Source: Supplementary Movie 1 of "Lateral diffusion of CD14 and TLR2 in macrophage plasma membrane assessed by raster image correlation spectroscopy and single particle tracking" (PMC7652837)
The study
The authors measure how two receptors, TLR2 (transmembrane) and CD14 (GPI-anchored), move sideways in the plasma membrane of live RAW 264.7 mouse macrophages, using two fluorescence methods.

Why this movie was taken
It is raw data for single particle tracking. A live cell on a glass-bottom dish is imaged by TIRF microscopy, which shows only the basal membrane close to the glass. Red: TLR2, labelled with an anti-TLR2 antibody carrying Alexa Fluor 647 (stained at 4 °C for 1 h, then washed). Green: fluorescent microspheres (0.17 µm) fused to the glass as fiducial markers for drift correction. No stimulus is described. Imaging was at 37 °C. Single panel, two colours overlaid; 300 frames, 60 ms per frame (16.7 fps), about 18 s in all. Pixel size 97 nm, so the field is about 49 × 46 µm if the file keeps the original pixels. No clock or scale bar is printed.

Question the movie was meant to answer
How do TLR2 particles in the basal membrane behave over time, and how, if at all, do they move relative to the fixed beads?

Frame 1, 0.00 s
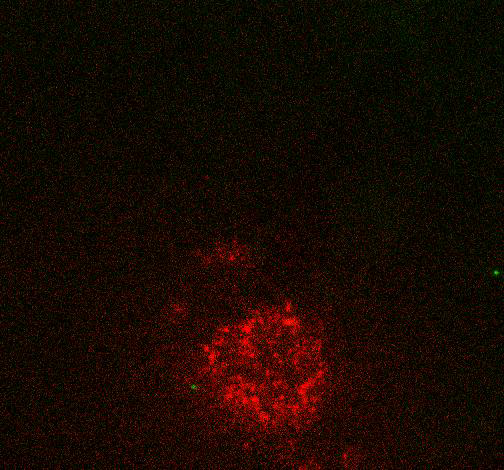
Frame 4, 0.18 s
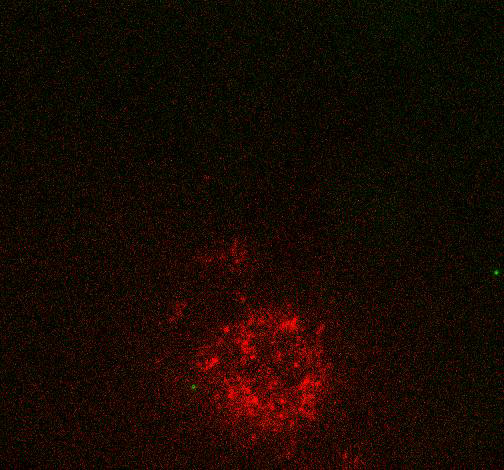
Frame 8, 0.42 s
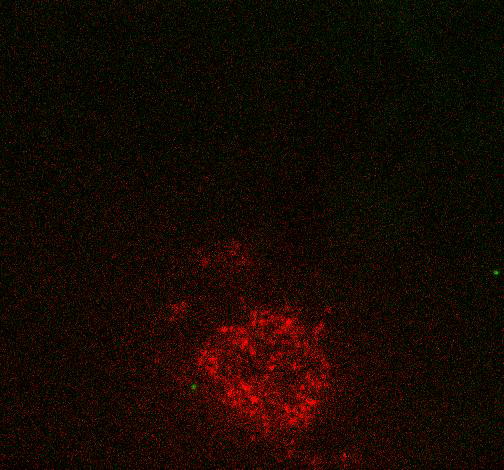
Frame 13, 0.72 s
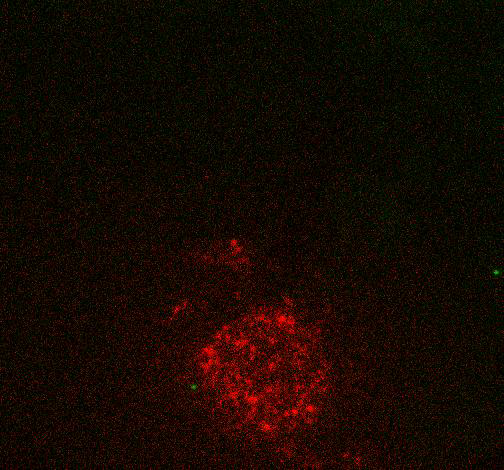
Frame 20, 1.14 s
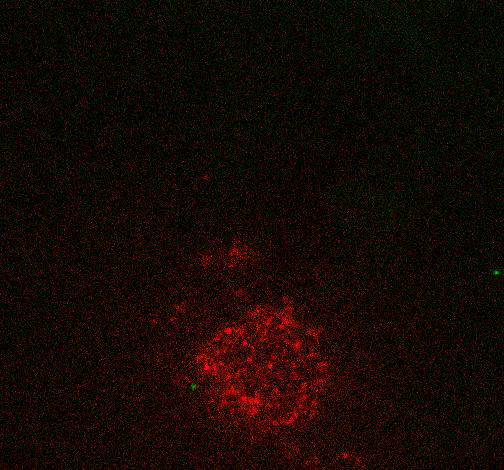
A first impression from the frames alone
A filled TLR2 footprint becomes a rim with a depleted centre, as if continuous TIRF bleaching is opposed by refill from the edge. Frames: TLR2 nearly fills the footprint at 0.00 to 1.14 s. The centre is visibly sparser by about 5 to 7 s and the rim dominates to 17.94 s, while the outline hardly changes. Earlier measurements put the centre near a fifth of its starting signal and the rim at nearly twice that. Known: TIRF bleaches mainly the basal membrane, so mobile unbleached receptors from the side and upper membrane can enter only at the edge. Inference: the rim's width and growth may report TLR2 mobility even where labels are too crowded to track. Central membrane lift or an uneven laser profile could also produce a rim.

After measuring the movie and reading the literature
Labelled receptors persist at cell's rim during bleaching
In one filmed macrophage lit continuously from below, labelled TLR2 receptors fade to about a fifth to a quarter of their starting signal in the centre of the footprint but only to about half near its edge, probably because unbleached receptors keep arriving there from the rest of the cell surface.

What cannot be tested comes first. There is one movie of one main cell, with no dark pause, membrane dye, laser series or fixed cell, so the pattern is seen but its cause is inferred.

The pattern is real. Late in the movie TLR2 signal is 0.47 of its start within 1 um of the footprint edge and falls smoothly to 0.20-0.25 beyond 3 um. The rim keeps more than the centre in 8 of 8 sectors of this cell. Spots show the same contrast, so it is not haze. The outline and beads barely move. The rim does not brighten, and the footprint was already uneven at the start.

Refill from the edge is the likeliest main cause, at about 60%. A single bleaching rate with a higher plateau towards the edge describes the decay better than slower bleaching towards the edge (BIC -3115 against -2850), and the fitted plateau is higher at the rim in 8 of 8 sectors, while the rate is slower in only 3 of 8. Longer-lived spots keep starting at the rim late in the movie, though blinking adds to these counts.

Several measurements count against a pure refill account. The rim still declines by 1.5% per second late on. The centre also levels off, at about a fifth, where refill should hardly reach. Spot loss rates do not separate refill from slow bleaching. The early decline is gentler at the rim by simple slope. Above all, the tracked D of 0.07-0.08 um2/s gives too narrow a rim: uniform-bleaching fits prefer 0.3 or more with both full-footprint masks and in 4 of 4 sector pairs. Weaker excitation where the membrane curves up narrows that gap but does not close it. Central lift remains possible. An earlier statement that tighter masks removed the preference was wrong: those masks were fragments. The reader's hope that rim width reports mobility is therefore not supported by this movie.

The paper's Figure 1a, from this same cell, shows tracks crowded at the edge and sparse in the centre, without comment in the text read. All four figures were opened; the supplement's figures could not be displayed. Refill of a bleached membrane patch from its edge is established and used in TOCCSL, and exchange through small TIRF footprints is noted for M2 receptors. What remains new is a rim profile for TLR2 in one cell, and a caution that pooled tracks over-represent the rim. A dark pause would decide: refill predicts inward recovery, lift does not.

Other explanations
(1) Slower bleaching where membrane curves up at the edge, so weaker excitation: about 22% as main cause, likely a contributor. For: log slope over the first 3.6 s is lower at 0-1.5 um (0.12-0.13 against ~0.19 /s); letting bleaching be weak near the edge lowers the misfit at D 0.07 from 209 to 161. Against: fitted rim rate slower in only 3 of 8 sectors; alone (D near zero) it fits worse, chi2 199 against 93-98. (2) Central membrane lift: about 9%. Would dim the centre without bleaching; central spots do become dimmer (median peak 45 to ~36) as well as fewer. Dimming may be loss of crowding; untestable without a membrane dye. (3) Uneven laser profile: about 3%; radius from field centre explains little. (4) Out-of-focus or unbleachable light from the cell side: about 6%; spots show the same contrast, so haze is not the rim, but it may feed the plateau. (5) Drift, saturation, repeated frames: excluded.

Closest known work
Nearest, opened: PMC10257147 (passages; TOCCSL): a bleached patch of plasma membrane is repopulated from its edge by unbleached molecules. Same principle; it uses an aperture, strong pulse and dark recovery, here illumination is continuous and the boundary is the cell's own footprint edge. PMC5780497 (passages): reaction-diffusion modelling of loss under repeated bleaching, for GFP inside cells. PMC3605596 (passages): in TIRF of M2 receptors in heart slices, small footprints and fast movement in and out of the evanescent field prevent bleaching correction; no rim profile. PMC4276291 (passages): FRAP and TIRF in E. coli, no rim profile in the parts read. PMC3415426: search hit only. Left as new: only the measured rim profile for TLR2 in one macrophage.

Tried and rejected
Correction: I had read two 'tighter' masks as removing the preference for high D. They cover only 35-42% of the footprint and reach only ~1.6 um deep, fragments of it, so they test nothing; that claim is withdrawn. D from rim width is still not a measurement: best value shifts between about 0.3 and 1, and depends on assumed uniform bleaching. The fit did pick the right D on the grid for model profiles made with 0.07 and 0.4. Local D by image correlation: scatter 0.02-0.34, and its simulated control reads 0.043 for 0.07 and 1.5 for 0.6. Spot survival by region: not discriminating. Satellite patches as edge-only controls keep 0.56-0.61, but the background box was crude; not relied on.

